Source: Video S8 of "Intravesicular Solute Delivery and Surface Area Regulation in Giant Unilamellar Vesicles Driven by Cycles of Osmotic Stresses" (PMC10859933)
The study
The authors make cell-free giant vesicles (GUVs) filled with 100 mM sucrose, change the glucose concentration of the surrounding bath, and film how the membrane responds, with no proteins present.

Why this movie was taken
It is a fluorescence recovery after photobleaching (FRAP) test on single-component GUVs (99 mol% POPC, 1 mol% Rho-DOPE) after a two-step osmotic cycle: a hypertonic bath (140 mM glucose), then a hypotonic one (about 60 mM). Red is Rho-DOPE, a fluorescent lipid marking membrane. The large ring is the mother GUV; the authors call the smaller round membranes in its lumen buds. The Rho-DOPE in one bud is bleached with a 561 nm laser. Single panel, spinning-disc confocal. The printed clock runs from 00:00 to 10:09, probably min:s (format not stated). The scale bar is unlabelled; it is 10 µm in the matching figure. Many frames are repeats.

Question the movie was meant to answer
What happens to the membrane fluorescence of the bleached bud over time, and what does that say about whether its membrane is connected to the mother GUV's?

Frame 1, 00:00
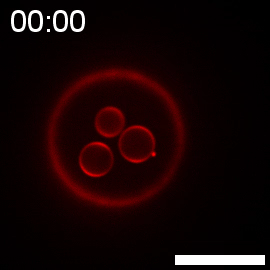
The system is a protein-free vesicle whose shape is set by water flow and lipid mechanics alone. Its wall is a fluid POPC bilayer, with Rho-DOPE diffusing laterally within it. Water crosses such bilayers far faster than sugars do, so a hypertonic bath draws water out and leaves the mother GUV with more membrane than its reduced volume needs. That excess can fold inward as buds. The hypotonic step then drives water back in, which should swell the mother and raise its membrane tension, pulling on any bud still attached.

Here the mother is round and about 15 µm across, consistent with a reinflated vesicle, and three spherical buds of roughly 3–4 µm remain in its lumen. All carry Rho-DOPE around their rims, so no bud appears bleached yet. The mother's broader, dimmer outline probably means this plane cuts its wall obliquely, not that it holds less dye. The bright spot on one bud could be a tiny vesicle or folded lipid.

No neck to the mother is visible, but one could be below resolution or out of plane. FRAP tests this: bleached dye does not recover, so a bud should brighten again only if fresh Rho-DOPE diffuses in through continuous membrane. A sealed-off bud should stay dark, because lipids pass through water very slowly.

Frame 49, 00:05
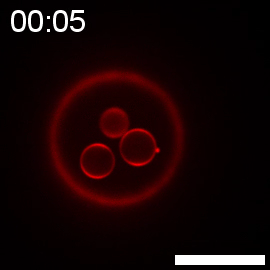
The buds are jostling inside the lumen while their membranes keep their dye, so this is still a pre-bleach baseline. The smallest bud looks blurred and dimmer, but its rim was sharp and bright at 00:04, just as the mother's outline briefly became smaller and broader. The mother's outline then returned to its earlier size. A focal shift explains both changes better than bleaching and recovery or sudden water loss, and it supports the earlier reading that this plane cuts the mother's wall obliquely. The smallest bud's centre therefore probably lies farther from the mother's equator than the centres of its neighbours.

The smallest bud shifts by roughly half a micrometre, now appearing to touch the largest bud, and the bright spot moves partway around the largest bud's rim. Either that bud is rotating or the spot is sliding on its fluid surface. Thermal motion could easily produce displacements this small, so they cannot tell whether the buds are free or held by thin, flexible necks.

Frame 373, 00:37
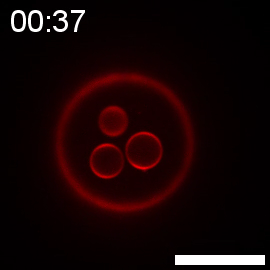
The buds are still in their pre-bleach state and moving passively: all three keep their Rho-DOPE, with no bleaching evident. The mother drifts about 1 µm, and the two larger buds largely travel with it. The smallest lags and separates from the largest by about 1 µm, so their earlier contact was not lasting adhesion or fusion.

The bright spot swings back and forth before reaching the opposite side of the optical section from the smallest bud, dimming as it probably leaves focus. Its reversals and persistent contact suggest an attached particle carried by Brownian rotation or sliding on fluid membrane. If the clock is min:s, thermal rotation could turn a bud this size that far.

Buds holding bath glucose would be lighter than the sucrose lumen and may float against the mother's upper wall. That would explain the oblique wall section, the smallest bud's offset centre and the modest travel, so restricted motion does not demonstrate necks.

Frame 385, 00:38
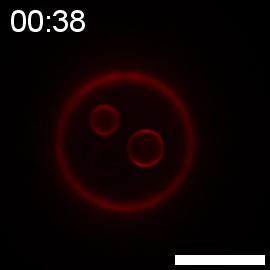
The 561 nm pulse has now bleached one bud: the middle-sized one beside the largest loses essentially all visible Rho-DOPE within one clock step, ending the baseline. Bleaching destroys the fluorophores but should leave the bilayer in place, so the bud is probably still there, unseen; an extremely faint trace may mark its outline. Bursting or leaving focus is less likely, given the abrupt loss.

The mother and other two buds also dim but keep clear rims, and the mother stays round and unchanged in size. Their shared dimming suggests collateral bleaching or altered imaging rather than dye drained through one neck, and sets a lower reference for recovery. The smallest bud moves about 1 µm, still ordinary jostling.

The mother holds over ten times the bud's membrane area, making it a large dye reservoir. With typical POPC diffusion, an open neck should probably refill the bud within seconds to tens of seconds. One dark frame cannot yet decide.

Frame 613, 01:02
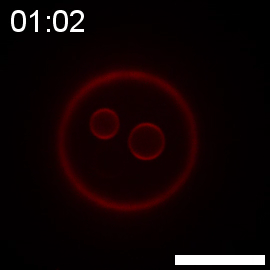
The bleached bud is not regaining Rho-DOPE: about 24 s after the pulse (if the clock is min:s) its place beside the largest bud is still almost dark. A very faint ring of the bud's original size persists there throughout at roughly 2% of its earlier brightness, neither fading nor steadily brightening, so the bilayer survived with nearly all its dye destroyed. The dim haze around it, probably out-of-focus mother wall, evens out within about 5 s, as expected if Rho-DOPE still spreads freely in the mother. The mother and the two unbleached buds keep clear rims, so fluorescent lipid is available and imaging can still reveal it.

A short, open neck should probably have allowed visible refilling by now, so this favours a sealed-off bud. It is not yet decisive, because a long or very narrow tether would slow lipid exchange to minutes.

The mother stays round and similar in size, with no sign of further swelling. The largest bud's bright spot reappears at different points on its rim before leaving view, consistent with a particle still attached and moving passively. The visible buds shift by less than 1 µm, which does not establish whether either is tethered.

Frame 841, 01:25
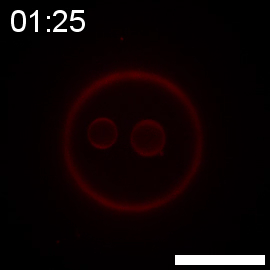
The bleached bud still has not refilled about 47 s after the 00:38 pulse (if the clock is min:s), and it was probably bleached a second time. Between 01:03 and 01:04 every membrane dims in one step but by different amounts: the smallest bud by nearly 40%, the largest by about 25%, the mother's wall by less than 20%. The lumen darkens most around the bleached bud, whose residual ring vanishes. Altered illumination should dim everything alike, so a second local exposure with spill-over onto its neighbours fits better, although no label reports it. The bud can no longer be followed, so recovery would now have to show as a new rim, and none emerges. A short, open neck should probably have delivered visible Rho-DOPE within this time, which favours a sealed-off bud, though a long, very thin tether could still be slow.

A faint particle appears in the lumen 2–3 µm from the largest bud, and at 01:25 a small spot sits against that bud's rim. If these are the original spot, my earlier reading of persistent attachment was too firm; a separate or loosely tethered membrane fragment is equally possible.

The smallest bud blurs, then sharpens again after shifting about 1 µm, probably by thermal motion through the focal plane. The mother stays round at constant size, suggesting no large net water flow.

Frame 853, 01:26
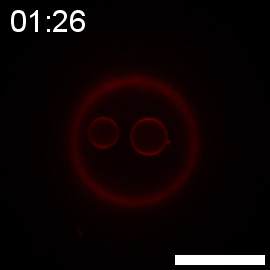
The bleached bud shows no return of Rho-DOPE, and the mother is probably not losing water despite its smaller outline. That outline narrows from about 15 to 14 µm and broadens in one clock step while the largest bud's rim sharpens and widens slightly, as expected if the focal plane moved away from the mother's equator and nearer that bud's own. Real shrinkage this fast would need far quicker water flow than POPC membranes should allow at these osmotic differences.

The shift places the largest bud off the mother's equator too, compatible with buds gathered against one wall, though not showing which side is up. The bleached bud stays dark in this different plane as well, making simple loss of focus less likely and modestly strengthening the sealed-off reading.

The small spot moves about 30° around the largest bud yet remains at its rim. This supports attachment again, probably with sliding over fluid membrane, perhaps aided by rotation.

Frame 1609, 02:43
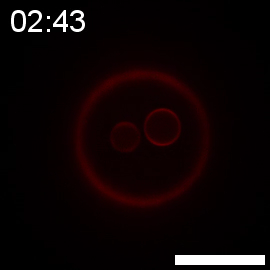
The bleached bud still has not exchanged lipid with the mother: about two minutes after the pulse (if the clock is min:s), no third Rho-DOPE rim has emerged. An open neck should have refilled it by now. A very long, thin tether would now have to be unusually restrictive, so a sealed-off bud is increasingly likely, although a dark bud cannot be followed if it drifts out of plane.

The smallest bud moves nearly 2 µm toward the mother's centre, meets the largest at 02:05, then separates without fusing. It blurs by 02:18 and partly sharpens by 02:43 while its neighbour stays crisp, so it probably changed depth rather than lost dye. Drifting inward along a curved wall would do this, which suits buds resting against that wall but does not reveal necks.

The spot leaves the largest bud's rim; a similar speck lies about 1 µm away at 01:39, touches the rim again at 01:40 and about 01:46, and later leaves view. If it is one particle, contact is transient or loose, so my attachment reading was again too firm.

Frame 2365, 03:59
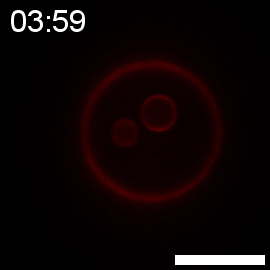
The bleached bud still shows no lipid supply from the mother: more than three minutes after the pulse (if the clock is min:s), no third Rho-DOPE rim has appeared. Only an extremely restrictive tether could now explain this in a connected bud. Sealing is the better explanation, provided the bud has not stayed out of focus.

The two visible buds wander 1–2 µm relative to the mother. They come close at 02:55, then part without fusing or adhering lastingly. Each tends to sharpen when farther from the mother's centre and blur when nearer: the smallest is crisp at 03:09 while the more central largest softens, then that bud sharpens again as it moves outward. This fits buds sliding or rolling along a curved wall, still without revealing necks.

The mother's outline widens slowly by about 5% while both buds soften by 03:59, suggesting focus drifting back toward its equator more than swelling. A similar spot returns repeatedly to the largest bud's rim, at 02:53, 03:03, 03:09 and 03:23–03:28, at different points on the rim and with gaps between sightings. That fits a particle staying close to this bud while moving in and out of the plane, in transient or loose contact.

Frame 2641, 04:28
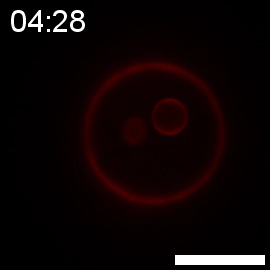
The bleached bud still receives no visible lipid from the mother: nearly four minutes after the pulse (if the clock is min:s), no third Rho-DOPE rim has appeared. This adds time to the case for sealing without changing it, and the caveat that the dark bud could lie out of plane remains.

The two visible buds move about 1 µm in the same direction relative to the mother, keeping a nearly constant gap. Shared flow in the lumen, or drag coupling between close neighbours, could carry them together; this does not show that they are linked or necked. The smallest moves inward and becomes a diffuse disc, as if the plane now grazes its cap, while the largest moves slightly outward and sharpens. Both fit buds travelling along a curved wall.

A faint speck appears just outside the largest bud's rim at 04:14 and on the same side at 04:23, about half a micrometre away. That fits a loose tether or a nearby free fragment. The mother's size is steady, suggesting little net water flow.

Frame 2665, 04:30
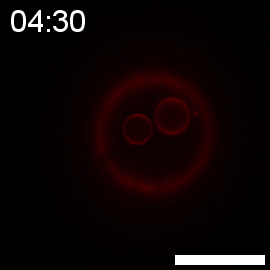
The bleached bud remains without Rho-DOPE, and this interval searches a different depth for it. The mother's section narrows from about 15.5 to 12.5 µm and blurs within two clock steps while the smallest bud changes from a diffuse disc to a crisp ring. The largest is widest and sharpest in between. A refocus of a few micrometres away from the mother's equator fits this sequence; real water loss would be too fast. The smallest bud therefore lies slightly farther from that equator than its neighbour, and the geometry puts both near one wall.

Still no third rim appears in planes that cut both buds near their widest, which weakens the out-of-plane caveat and strengthens the case for sealing. Earlier blurring that I attributed to buds moving along the wall was probably partly focus drift.

The speck holds about half a micrometre outside the largest bud, still compatible with an unresolved tether or a small free vesicle nearby.

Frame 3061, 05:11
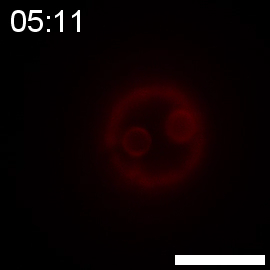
The bleached bud still gains no visible Rho-DOPE about four and a half minutes after the pulse (if the clock is min:s), while the imaging plane drifts toward the mother's pole. The mother's section narrows gradually from about 12.5 to 10 µm and blurs. Slow water loss could also shrink it, but drift better explains why the largest bud turns from a 4 µm crisp ring into a narrower diffuse disc while the smallest stays a softer ring. Spheres resting against one curved wall would look like this: the smaller bud's centre can sit closer to that wall, so the plane leaves the larger bud first.

The buds touch or nearly touch around 05:03, then part by over 1 µm without fusing, again like free thermal motion. The largest moves toward the mother's rim, which would also carry it away from this plane.

An uneven patch on the mother's wall beyond the smallest bud forms no ring, so it is not recovery. The case for sealing persists, though this off-centre plane adds little to it. The speck is gone by 04:37.

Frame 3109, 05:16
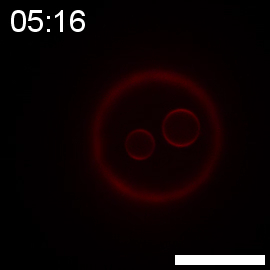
The bleached bud still gains no visible Rho-DOPE about 4 min 38 s after the pulse (if the clock is min:s), even as the plane moves from near the mother's pole back toward its equator. The mother's section widens from about 10 to more than 15 µm by 05:14, then narrows to 14 µm, while the largest bud sharpens and the smallest blurs to a disc, then sharpens again. Refocusing, with a brief overshoot, explains this sequence. POPC membrane could not stretch or pass water that fast, so the earlier narrowing was drift rather than slow water loss.

Both labelled buds now give crisp rims of about 4.2 and 3.4 µm, showing no lasting change in size or dye. No third rim appears at any depth crossed, which further weakens the out-of-plane caveat and favours sealing.

A speck returns about half a micrometre outside the largest bud at 05:14, then fades as focus shifts. Its earlier disappearance was therefore probably a matter of depth; it could be loosely tethered or free.

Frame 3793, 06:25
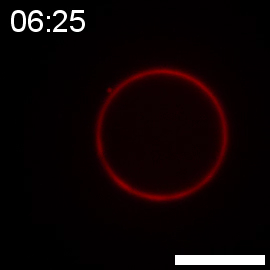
The bleached bud still receives no visible lipid from the mother more than five and a half minutes after the pulse (if the clock is min:s), and the plane now sweeps through the whole vesicle without finding a third rim. Both unbleached buds are clearly resolved at 06:14 in a section of about 13.5 µm. At 06:19 the plane reaches the pole beyond them, where only a blurred, lobed patch of membrane remains, and by 06:22 it crosses the mother's widest section, a thin, sharp wall 19.3 µm across enclosing no bud. By 06:25 the section is down to about 14 µm, still empty, so the plane has entered the opposite half.

The mother is therefore larger than the 15 µm I first estimated. The buds' centres lie about 7 µm from its equator, close enough to the near pole for buds 3–4 µm wide to rest almost against the wall. That fits buoyancy or weight gathering them there. The mother holds nearly twenty-five times the bleached bud's membrane area, ample Rho-DOPE to supply an open neck, so sealing remains the better explanation; empty planes themselves cannot test recovery.

Earlier, the speck touched the largest bud at 06:01, then sat just off its rim, again fitting loose contact. The speck outside the mother at 06:25 is probably a separate lipid particle.

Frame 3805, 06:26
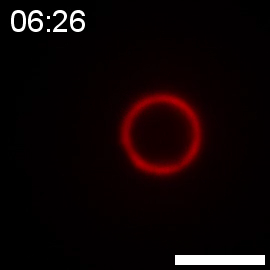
The mother GUV is probably unchanged; the imaging plane is passing through its half opposite the buds. Its section narrows from about 14 to 8 µm in one clock step while staying round and concentric. True shrinkage would mean losing roughly 80% of its volume and two-thirds of its visible membrane area, far faster than water crosses POPC, with no folds or new buds to take up the lipid. The wall also broadens and brightens, as an oblique cut near a pole would collect more Rho-DOPE. Sections of similar size in the buds' half were much dimmer, so this pole may also lie nearer the objective.

Earlier sections of 10–12 µm on the other side contained buds, but this one is empty, which supports buds gathered against one wall, perhaps by buoyancy.

No refilled bud lies at this depth, slightly narrowing where one could hide. With the labelled buds also out of plane, however, recovery itself is not being tested here.

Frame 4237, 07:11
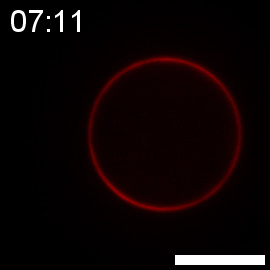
The bleached bud still has no visible supply of Rho-DOPE: between 06:34 and 07:02, about six minutes after the pulse (if the clock is min:s), both unbleached buds are crisp again but no third rim has appeared. Their return at unchanged diameters of about 4.2 and 3.4 µm confirms that their disappearance was only a change of depth. A sealed bud remains the best explanation.

The plane crosses the mother's equator twice, at 06:28 on the way back to the buds and at 07:09 on the way out again. Both sections are thin-walled, empty of buds and about 19.2 µm across, matching 06:22, so the mother has neither swollen nor shrunk measurably over this time. By 07:11 the section is down to 16.7 µm on the far side. From the 12–13 µm sections in which they are crisp, the buds lie 7 µm or slightly more from the equator, near one wall.

The speck passes through the gap between the buds to the largest bud's other side, so a fixed tether is less likely than a mobile particle nearby.

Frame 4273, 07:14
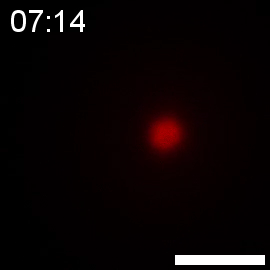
The mother GUV is a closed, nearly spherical shell in the half away from the buds, as expected if the hypotonic step has reinflated it. Its section stays round and concentric while narrowing from 16.7 to about 14 and then 11 µm, before closing into a filled disc about 3.5 µm across. Actual shrinkage would mean losing nearly all its volume and membrane within three clock steps, so the plane, already past the equator at 07:11, has almost certainly moved on to the pole.

The final disc is bud-sized but is not the bleached bud refilled. It lies on the mother's central axis, has no separate wall around it, and is filled because the plane grazes the fluorescent cap. The cap's fairly even signal fits Rho-DOPE mixing freely in one fluid phase.

No bud rim appears on the way, which strengthens the 06:26 reading that the labelled buds gather in the other half. No refilled bud is hiding here either, though recovery at the buds' own depth is not tested.

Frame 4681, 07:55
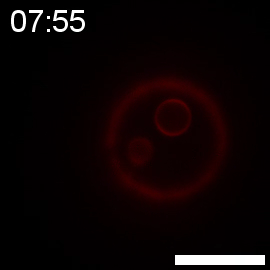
The bleached bud still receives no visible lipid from the mother more than seven minutes after the pulse (if the clock is min:s). Both unbleached buds are crisp at 07:28 and 07:35, yet no third rim appears beside them, so sealing remains the better explanation.

Returning from the empty pole, the plane recrosses the mother's 19 µm equator at 07:16 and enters the buds' half at 07:17, where it grazes only the largest bud. It goes on through crisp rings of both buds at 07:18, then swings back by 07:21 to a 16 µm section in which the largest is a disc and the smallest a faint smudge. Both passes confirm that the larger bud reaches nearer the equator.

Later the smallest bud blurs into a shrinking disc while its neighbour stays sharp, so it has probably changed depth. It drifts slightly inward, then outward by nearly 1 µm, yet stays blurred. My picture of buds riding along the wall may therefore be too strict; thermal motion may also lift them off it.

The speck nears the largest bud, touches its rim at 07:41, then vanishes, again suggesting loose contact.

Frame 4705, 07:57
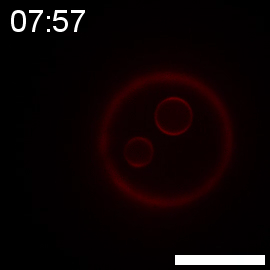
The bleached bud still gains no visible Rho-DOPE about 7 min 19 s after the pulse (if the clock is min:s), while the imaging plane swings toward the pole nearest the buds and back. The mother's section narrows from about 13 to 10 µm and returns at 14 µm within two clock steps, too fast for water to leave and re-enter. No third rim appears at any of these depths, so sealing remains favoured.

At the poleward plane the largest bud is a filled disc, cut through its cap, while the smallest has no separate outline. A diffuse, inward-bowed patch of wall lies at its position, probably the bud's blurred cap overlapping the mother's wall, though a local dent or an unresolved attachment is possible.

The smallest bud now fades first, the reverse of 05:11, so the two have probably exchanged relative depth, showing mobility without excluding flexible tethers. Both regain crisp rims at 07:57, so part of the 07:55 blur I attributed to that bud's own movement was focus drift.

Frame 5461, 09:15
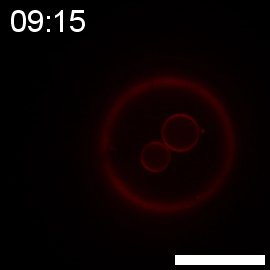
The bleached bud still receives no visible Rho-DOPE more than eight and a half minutes after the pulse (if the clock is min:s). The two unbleached buds are again crisp at about 4.2 and 3.3 µm, yet no third rim appears, so sealing remains the best explanation.

The labelled buds meanwhile drift together: a gap of nearly 2 µm closes gradually until they touch by 09:01, and they are still touching at 09:15. Both rims stay round with no flattened contact, so neither fusion nor strong adhesion is evident. The pair now straddles the mother's central axis, as expected if buoyancy or weight gathers mobile buds at the deepest point of one curved wall, though chance motion or an unseen neighbour could also bring them there.

A speck touches the largest bud's rim at 08:36 and sits just off it at 09:15, when fainter specks also appear near the mother's wall. Earlier sightings therefore need not all have been one particle.

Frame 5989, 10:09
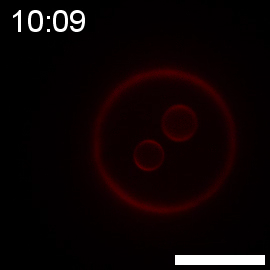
By the end, the bleached bud still shows no lipid supply from the mother: about nine and a half minutes after the pulse (if the clock is min:s), no third Rho-DOPE rim has appeared. With a reservoir nearly twenty-five times its membrane area, a bud joined by an open neck should have refilled. It was therefore most likely already sealed off when bleached, meaning a lipid bilayer can separate without proteins. The scission itself was not seen, perhaps driven by tension from the hypotonic step. The dark bud was not tracked once its faint residual ring vanished at 01:04, and neither of the other two buds was fully bleached, so their connections remain untested.

Those two part from contact by 09:24 to a gap of just over 1 µm, so their touching was transient and my idea that they had settled together is weakened. The largest softens as the mother's section widens from about 14 to 15 µm, fitting focus drift toward the equator; the smallest stays crisp, so their relative depth has probably changed again. A speck reappears about a quarter-turn around the largest bud by 09:50, still loosely associated.

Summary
This protein-free system is driven by osmotic water flow and bilayer mechanics. In the hypertonic bath, water loss should leave the mother GUV with spare POPC membrane that can fold inward as buds. The hypotonic bath should then reinflate the mother and tense its wall. The movie starts after both steps, so neither budding nor scission is seen.

From 00:00 to 00:37, three round buds carry Rho-DOPE and jostle passively. At 00:38 the pulse removes about 98% of the middle-sized bud's ring signal, while the mother and other buds dim but keep their rims. A faint residual ring stays near 2% without brightening until 01:04, when it vanishes as all membranes dim unequally, probably a second bleach exposure. Rho-DOPE diffuses within continuous membrane but crosses water very slowly, so only a connected bud should refill. No third rim emerges by 10:09. The other buds wander 1–2 µm, sometimes touch and part unfused, and stay about 4.2 and 3.4 µm wide. The mother's apparent size changes are best explained by focus shifts: its widest section is 19.2–19.3 µm each time the plane crosses its equator (06:22, 06:28, 07:09, 07:16).

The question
The bleached bud shows no visible recovery for about nine and a half minutes (if the clock is min:s). The mother has nearly twenty-five times its membrane area, and Rho-DOPE diffuses at about 3.7 µm²/s in giant DOPC liposomes [PMC4936743], so an open neck should have refilled it visibly within tens of seconds to a few minutes. Its membrane was therefore most likely already disconnected when bleached. In related work, daughter vesicles formed inside GUVs by osmotic reversal also appeared fully disconnected [PMC8785185].

The movie answers the recovery question fairly clearly and the connection question partly. Comparing 00:37 with 00:38, 01:03, 04:30 and 10:09 shows the loss without return; 06:22 and 07:11 cannot test it because every bud is out of plane. The dark bud was not tracked after 01:04, an extremely restrictive tether remains possible, and this movie has no connected bud as a positive control. Another FRAP movie from the same study does show a bleached bud regaining a ring, visible within about 12 s and roughly five times brighter after about 1.5 min, so such recovery can be detected; that bud is presumably connected.

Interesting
First, the visible buds stay in one half of the mother, about 7 µm from its equator and almost against the wall, leaving the equatorial and opposite-pole sections empty of buds (06:22–06:26, 07:09–07:14). Trapped glucose lighter than the sucrose lumen could make them float. The mother's wall looks about half as bright in the buds' half as in similar-sized sections opposite, as if the buds' side lies farther from the objective, which would be the top on an inverted microscope. I am confident of the grouping, unsure of the cause. Side-view stacks with density-matched sugars would test it.

Second, the unbleached buds stay spherical and constant in size. If they sealed in the 140 mM bath, trapped solute could keep them osmotically inflated as the mother's lumen was diluted. This is a guess, since out-of-plane necks could also exist. Bleaching each bud, and adding a soluble dye at each osmotic step, would show whether and when each sealed.

Third, specks repeatedly appear at or near the largest bud's rim. They could be scission remnants, tethered lipid or free nanovesicles. Loose association is moderately likely, though identity between sightings is unproven. Fast volumetric tracking with FRAP of a speck could separate these.

